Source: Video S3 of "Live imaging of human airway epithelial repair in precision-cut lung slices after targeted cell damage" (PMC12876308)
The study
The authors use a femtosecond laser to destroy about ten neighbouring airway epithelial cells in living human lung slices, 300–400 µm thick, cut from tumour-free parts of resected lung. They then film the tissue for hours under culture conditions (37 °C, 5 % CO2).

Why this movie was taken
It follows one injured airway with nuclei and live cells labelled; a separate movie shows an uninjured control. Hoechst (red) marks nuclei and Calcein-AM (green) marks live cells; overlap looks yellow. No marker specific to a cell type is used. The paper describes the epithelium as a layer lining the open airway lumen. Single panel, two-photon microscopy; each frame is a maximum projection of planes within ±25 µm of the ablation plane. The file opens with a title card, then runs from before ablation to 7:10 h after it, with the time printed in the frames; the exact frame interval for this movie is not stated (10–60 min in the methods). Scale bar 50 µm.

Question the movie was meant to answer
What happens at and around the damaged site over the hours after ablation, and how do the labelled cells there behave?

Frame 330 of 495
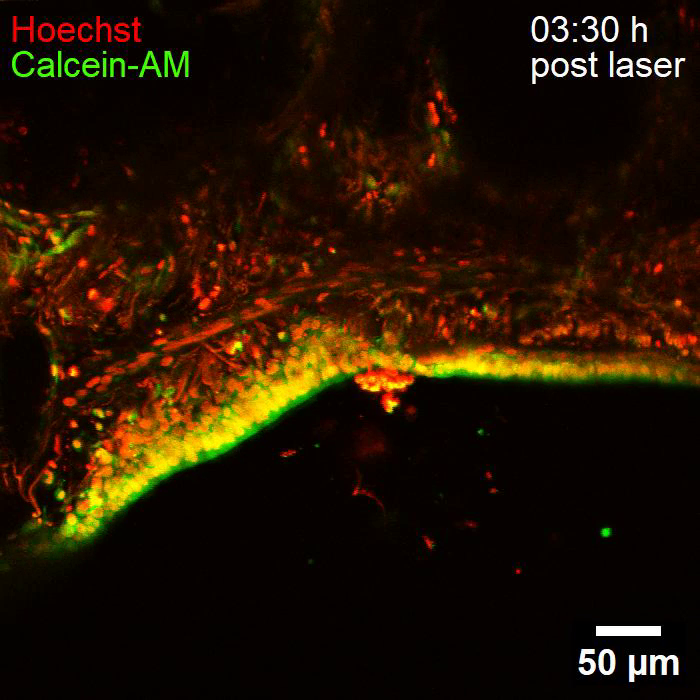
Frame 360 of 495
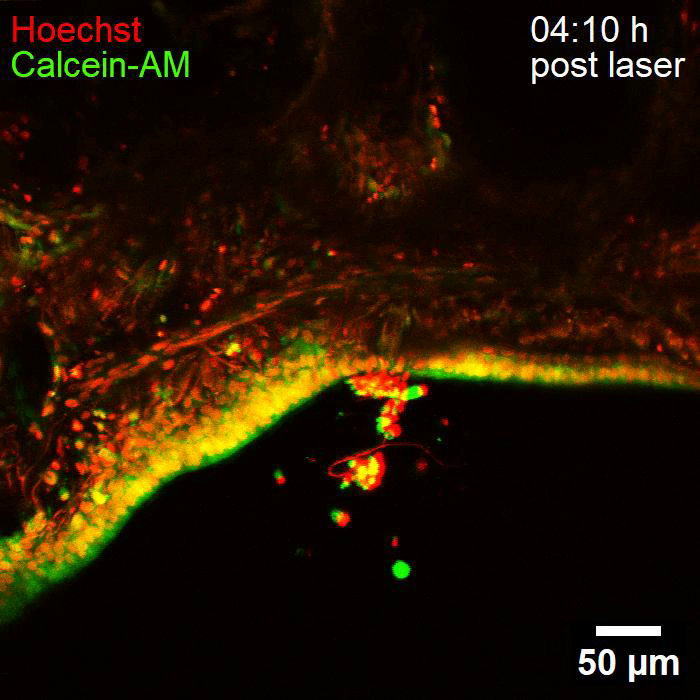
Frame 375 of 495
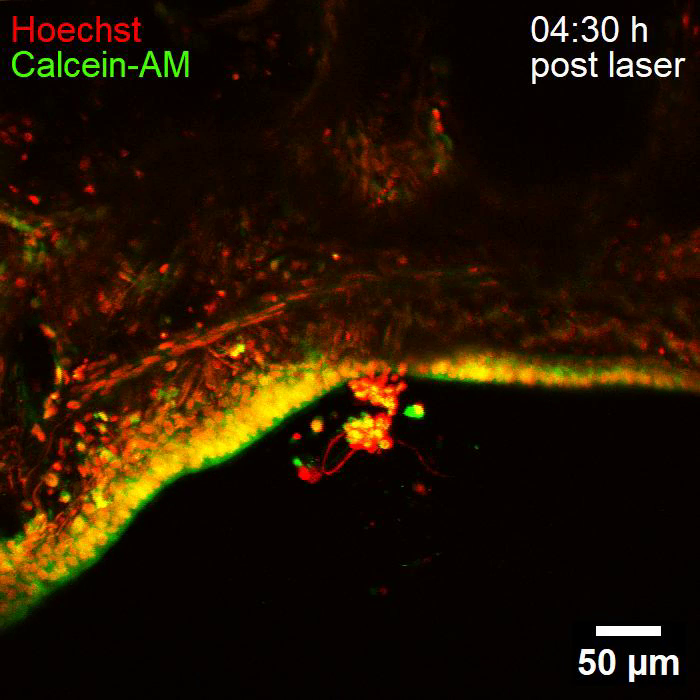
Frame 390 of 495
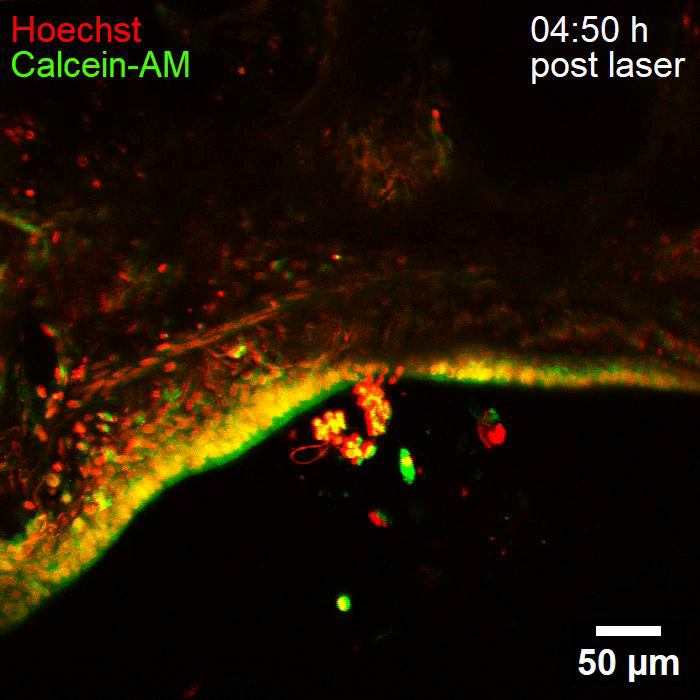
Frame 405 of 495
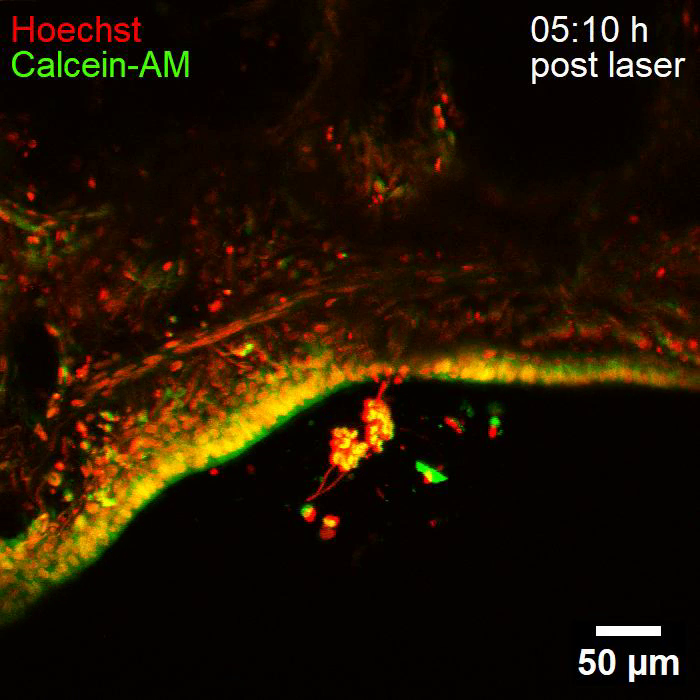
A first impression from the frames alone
Lumen material arrives as a group and leaves as a group, suggesting one mucus- or DNA-bound raft rather than many independently homing cells. Frames show: the lumen is nearly empty until 3:10 h. Scattered bodies, a hazy Hoechst body and a strand appear together by 3:30 h, stay near the wound for about three hours, and are all absent by 6:50 h and 7:10 h, while the tissue pattern barely changes. Established: airway mucus moves as sheets or strands and traps leukocytes and debris. Inference: the recruitment named in the title could largely be a drifting mucus raft that snagged on the corpse cap and then broke free. Leukocytes inside it could still be alive and motile. This matters because it gives a different mechanism for accumulation at a wound: sticky corpses capture passing material.

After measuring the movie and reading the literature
Wound debris and cells leave together, arrive gradually
In one film of a laser-wounded human airway slice, dead and live-stained bodies built up beside the wound over more than an hour and all vanished within one 20-minute step; what held them there and what released them were not tested.

Limits first: this is one event in one movie, sampled every 20 minutes, without mucus, DNA or cell-type stains. What held the bodies and what released them cannot be tested here.

The disappearance is real. All 13 objects listed at 6:30 h are gone at 6:50 h, and bright lumen area falls from 5112 px to 0. The tissue moves about 4 px, its calcein signal is not lower, and the depth of view barely changes. Corpses, strand and separate live-stained cells go together.

The arrival is less sudden than the first reader thought. Onset lies between 3:10 and 3:30 h, but bright area then grows about fivefold to 5:10 h. Depth of view begins to shift at the same time, although the lumen was near empty at a similar depth at 0:00. Some dots at 3:30 may be one particle caught in several planes, as in the control.

The hazy nuclear body may not have drifted in. At 1:10-1:20 h the right half of the dead-cell cap leaves the plane, and a blurred Hoechst glow lies below the cap from 1:40 to 2:30. By 3:50 a sharp clump with a looped strand lies nearby. That these are the same material is inference: the glow fades at 2:50, and weaker glow existed before the peeling. Later the clump hangs on a red stalk rooted at the wound.

Is it one raft? The clump and loop keep together. The small bodies do not: in 0 of 9 time-point pairs did a rigid shift match them better than scrambled positions, while a simulated raft was detected. Independent crawling, rapid turnover or a loose gel would all give this.

A loose support rooted at the wound remains plausible. The control lumen contains moving fluid, larger bodies here look compact by eye, and mucus strands grow from a wound in Video S1. Against it, Videos S1 and S2 show mucus and corpses without captured cells. None of the 4 other movies repeats the event.

The paper already reports the 3:30 h appearance, the detachment, the abrupt clearance and possible passive floating (Fig. 5), and credits presumably immune cells. Particle-collecting mucus threads are known in pig airway, and neutrophil clusters at laser wounds in zebrafish.

Verdict: group departure confirmed, once, and already reported; arrival as a drifting raft not supported; a wound-anchored scaffold possible but untested.

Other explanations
1) Drifting mucus raft that snagged on the cap (first reader), about 0.15. For: strand, haze and bodies all plain at 3:30. Against: gradual build-up, peeling and haze hours earlier, 0 of 9 pairs rigid. A loose raft is not excluded, because there are only 4-15 bodies per time point.
2) Independent leukocyte homing and active removal (authors), about 0.3 as the main story for arrival. For: calcein-positive single and elongated cells, clump fraction with strong green 0.28 at 3:50 to 0.59 at 5:50, no rigid motion. Against: does not by itself explain all bodies going in one 20-min step; no tracks at 20-min sampling; display changed at 4:50, inside the green rise; green fell again to 0.45 at 6:10.
3) Focus or display change. Rejected for departure. For arrival a contribution is possible (depth proxy starts to move at 3:30).
4) Flow pulse, bump or medium exchange at 6:30-6:50 as trigger, about 0.3, compatible with any of the above: not excluded. Tissue moved about 4 px; the Methods name no such event.

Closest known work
Nearest opened: PMC12876308 (source): same movie; reports the 3:30 arrival, detachment, abrupt loss and passive floating. Left as new: the gradual build-up in numbers, the early peeling of half the cap, and the failed rigid-raft test.
PMC8620232 (opened, passages): thin goblet-cell mucus threads in pig airway gather into assemblies that collect particles; mucus bundles attach and detach. Differs: beads, no wound or corpses.
PMC7372224 (opened, passages): neutrophils cluster at laser wounds in zebrafish by 20 min. Differs: minutes not hours, inside tissue, no release into a lumen.
Abstracts only: PMC5596833, PMC10661087, PMC9060506 (anchored or elastic mucus strands, no wound); PMC10980821 (DNA traps in neutrophil clusters).
Six searches found no report of a wound-anchored corpse and cell assembly released as a unit in a human airway slice; this is a limited search.

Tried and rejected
Focus, drift and display steps as cause of departure: rejected. Rigid raft for small bodies: 0 of 9 pairs above scrambled positions, while a simulated raft is detected (0.60). Red-to-green offsets as a flow measure: inconclusive, nucleus and cell body are naturally offset. First scale-bar reading hit text; replaced. S4 '8 bodies' proved to be an arc of repeated dots, most likely one particle. Automatic red-dominant cap area is contaminated by dim epithelium; R>120 box and images used instead. S5 area counts not used for a coherence test. Absence of trails in S3 was judged by eye only.

